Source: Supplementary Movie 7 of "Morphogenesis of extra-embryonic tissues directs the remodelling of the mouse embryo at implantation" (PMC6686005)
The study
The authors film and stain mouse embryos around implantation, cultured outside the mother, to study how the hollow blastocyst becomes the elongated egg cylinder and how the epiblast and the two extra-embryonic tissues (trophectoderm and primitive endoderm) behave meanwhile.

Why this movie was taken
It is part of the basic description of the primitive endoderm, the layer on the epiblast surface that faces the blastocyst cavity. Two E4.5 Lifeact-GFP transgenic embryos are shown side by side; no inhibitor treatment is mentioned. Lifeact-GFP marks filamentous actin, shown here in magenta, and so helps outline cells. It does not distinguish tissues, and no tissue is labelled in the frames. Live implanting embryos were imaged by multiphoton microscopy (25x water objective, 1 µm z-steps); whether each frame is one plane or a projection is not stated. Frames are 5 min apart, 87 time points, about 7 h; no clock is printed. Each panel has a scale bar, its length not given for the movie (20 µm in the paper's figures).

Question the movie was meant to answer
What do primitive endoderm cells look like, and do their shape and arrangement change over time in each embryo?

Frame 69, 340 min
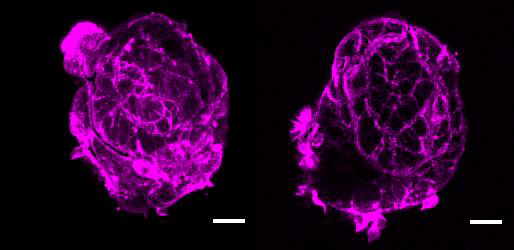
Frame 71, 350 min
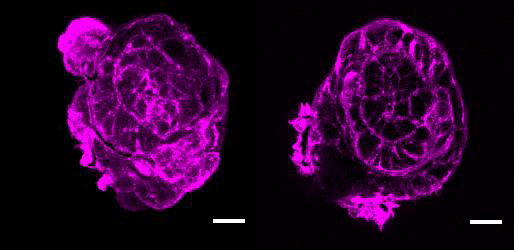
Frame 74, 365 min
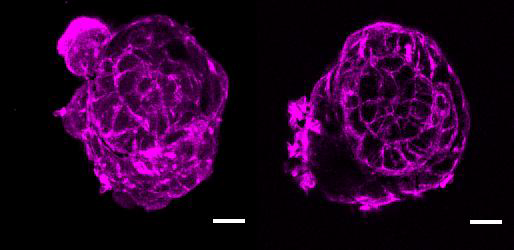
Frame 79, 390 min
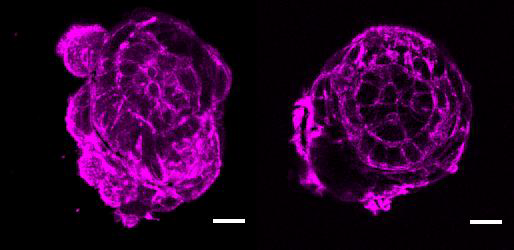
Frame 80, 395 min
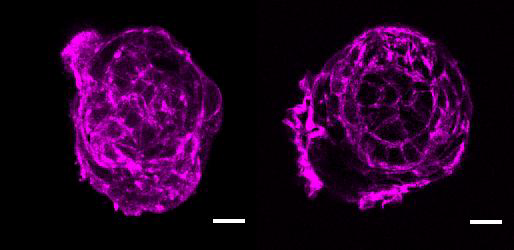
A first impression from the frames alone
Polar tissue thickens while the PrE under the epiblast halves its height and its cells become squarer. The frames show the tissue over the pole thickening, the epiblast moving distally, and the PrE falling from tall cells (about 30 µm) to a low row (13-14 µm), if the scale bar is 20 µm. All three changes begin at about the same time. The PrE cavity-facing contour hardly advances, so the layer is squeezed between a moving epiblast and a nearly fixed free surface. This is more specific than PrE simply being carried along. Other work links trophectoderm morphogenesis to PrE stretching. It is a guess that the free surface resists, through apical actomyosin or contact with the crowded mural side. Slow tilt of the embryo is the main alternative.

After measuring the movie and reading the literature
Endoderm flattens as pole thickens: already reported
In one filmed mouse embryo the endoderm under the epiblast drops to about half its height as the tissue over the pole thickens, which the paper already shows in this same embryo, and the added idea that the layer is squeezed against a resisting surface was not supported.

What could not be tested comes first. Whether the endoderm is compressed, stretched or partly re-sliced needs z-stacks re-cut along a fixed axis, cell volumes and an ablation or inhibitor test. None is possible on this file, and the one proxy available, Movie 6, went against compression.

As a mouse blastocyst implants, the trophectoderm over the pole thickens, and the primitive endoderm under the epiblast goes from tall cells to low ones while it spreads. In the right-hand embryo (1 of 1 showing it) both are visible. Taking the bar as 20 µm, endoderm height falls from 31.7 to 15.2 µm, polar tissue thickens from 8.9 to 19.7 µm, and the epiblast border moves 12.7 µm distally. Onset is shared at about frame 67, and the half-courses agree at about frame 70 once a tracing error of mine is corrected. This supports the first reader's timing. Whether cells also widen was not shown.

The starting height needs care. Between frames 54 and 55 the layer jumps from 17.8 to 29.2 µm, and the image correlation drops to 0.53, the lowest of 86 steps in that panel. Before the jump the layer reads 15-17 µm, much as at the end. Against a pure artefact, the later fall is mostly continuous. During it the embryo shortens and widens, so tilt or cavity shrinkage may contribute.

The free surface does fail to advance in this embryo; it even retreats 5.7 µm while the mural wall comes in 17 µm. That alone does not show resistance. In Movie 6 the polar cap thickens, the free surface advances about 33 pixels with the epiblast, and the layer does not thin. That is one embryo, with another label and a layer that starts low, so it tests the resisting surface but not the tall-to-low change. A later paper also concluded that the primitive endoderm does not prevent epiblast expansion.

The ordinary part is already published. The text describes columnar cells becoming cuboidal together with polar expansion and cites this movie. Fig. 5c and Supplementary Fig. 7b are stills of this same embryo, Fig. 5b counts fixed cells, and Fig. 6f correlates trophectoderm and endoderm shape. The Discussion already offers stretching and epiblast movement as possible causes.

What is left as new is squeezing against a resisting surface, which is untested here and not favoured. One caution is worth keeping: because of the frame 54/55 jump, this clip should not be used to date or time how the endoderm becomes tall.

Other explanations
1. PrE squeezed between an advancing epiblast and a resisting free surface (first reader). FOR: in this embryo the border advances 12.7 µm and the free surface does not; pole thickening and flattening share onset and half-course within a frame or so. AGAINST: in Movie 6 the free surface advances with the epiblast and the layer does not thin (1 of 1), though that layer starts low; the surface here retreats with the incoming mural wall; a later paper finds PrE does not prevent epiblast expansion. No force or cell-volume test exists. About 7%.
2. Purely tilt or re-slicing. FOR: 54/55 jump, outline change. AGAINST: opposite changes in two layers, continuous fall, fixed-embryo counts. About 10%.
3. PrE stretched as the pole expands (authors). FOR: Fig. 5c, Fig. 6d-f, Discussion. AGAINST: septum spacing hardly changes here, a weak count. A mechanism inside the best explanation; untested by this movie.
4. Mural contact or cavity shrinkage presses the layer. FOR: PrE-to-mural gap 25 to 14 µm. AGAINST: in Movie 6 the gap closes from 39 to 11 px without thinning. About 3%.

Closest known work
Nearest: PMC6686005 (source; passages and figures opened). Same embryo, same sequence, quantified in fixed embryos. Left as new: only the squeezing mechanism, which the evidence does not support.
- PMC7816124 (passages opened): polar trophectoderm pushes the epiblast; pushing distance rises at every stage; PrE 'does not prevent epiblast expansion'. In the passages read it does not measure PrE height.
- PMC8318228 (passages opened): model in which trophectoderm morphogenesis moves the epiblast; cites the source for PE stretching.
- PMC13046470, PMC1978209: search openings only.

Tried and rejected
- Event order (distal border before proximal): withdrawn. It rested on a seeded trace that was about 8 px wrong at frame 69 and unreliable at 70; the unseeded check shows the events within a frame or two of each other.
- A 26.7 to 19.7 µm fall in one 5-min step: withdrawn for the same reason.
- Septum counts as proof of squarer cells: 2-5 per frame, narrow cells missed.
- Mask area as a tilt test: about 11,700 to 10,700 µm², not decisive.
- Polar thickness at frames 86-87 (26-27 µm): edge-tracking jump, discarded.
- Left embryo as a no-expansion control: its own image jumps (0.42-0.56 at steps 78, 79, 82) make it unsuitable.
- Movie 6 as a full repeat: not possible, its layer is already low at the start; it tests only whether the free surface advances.

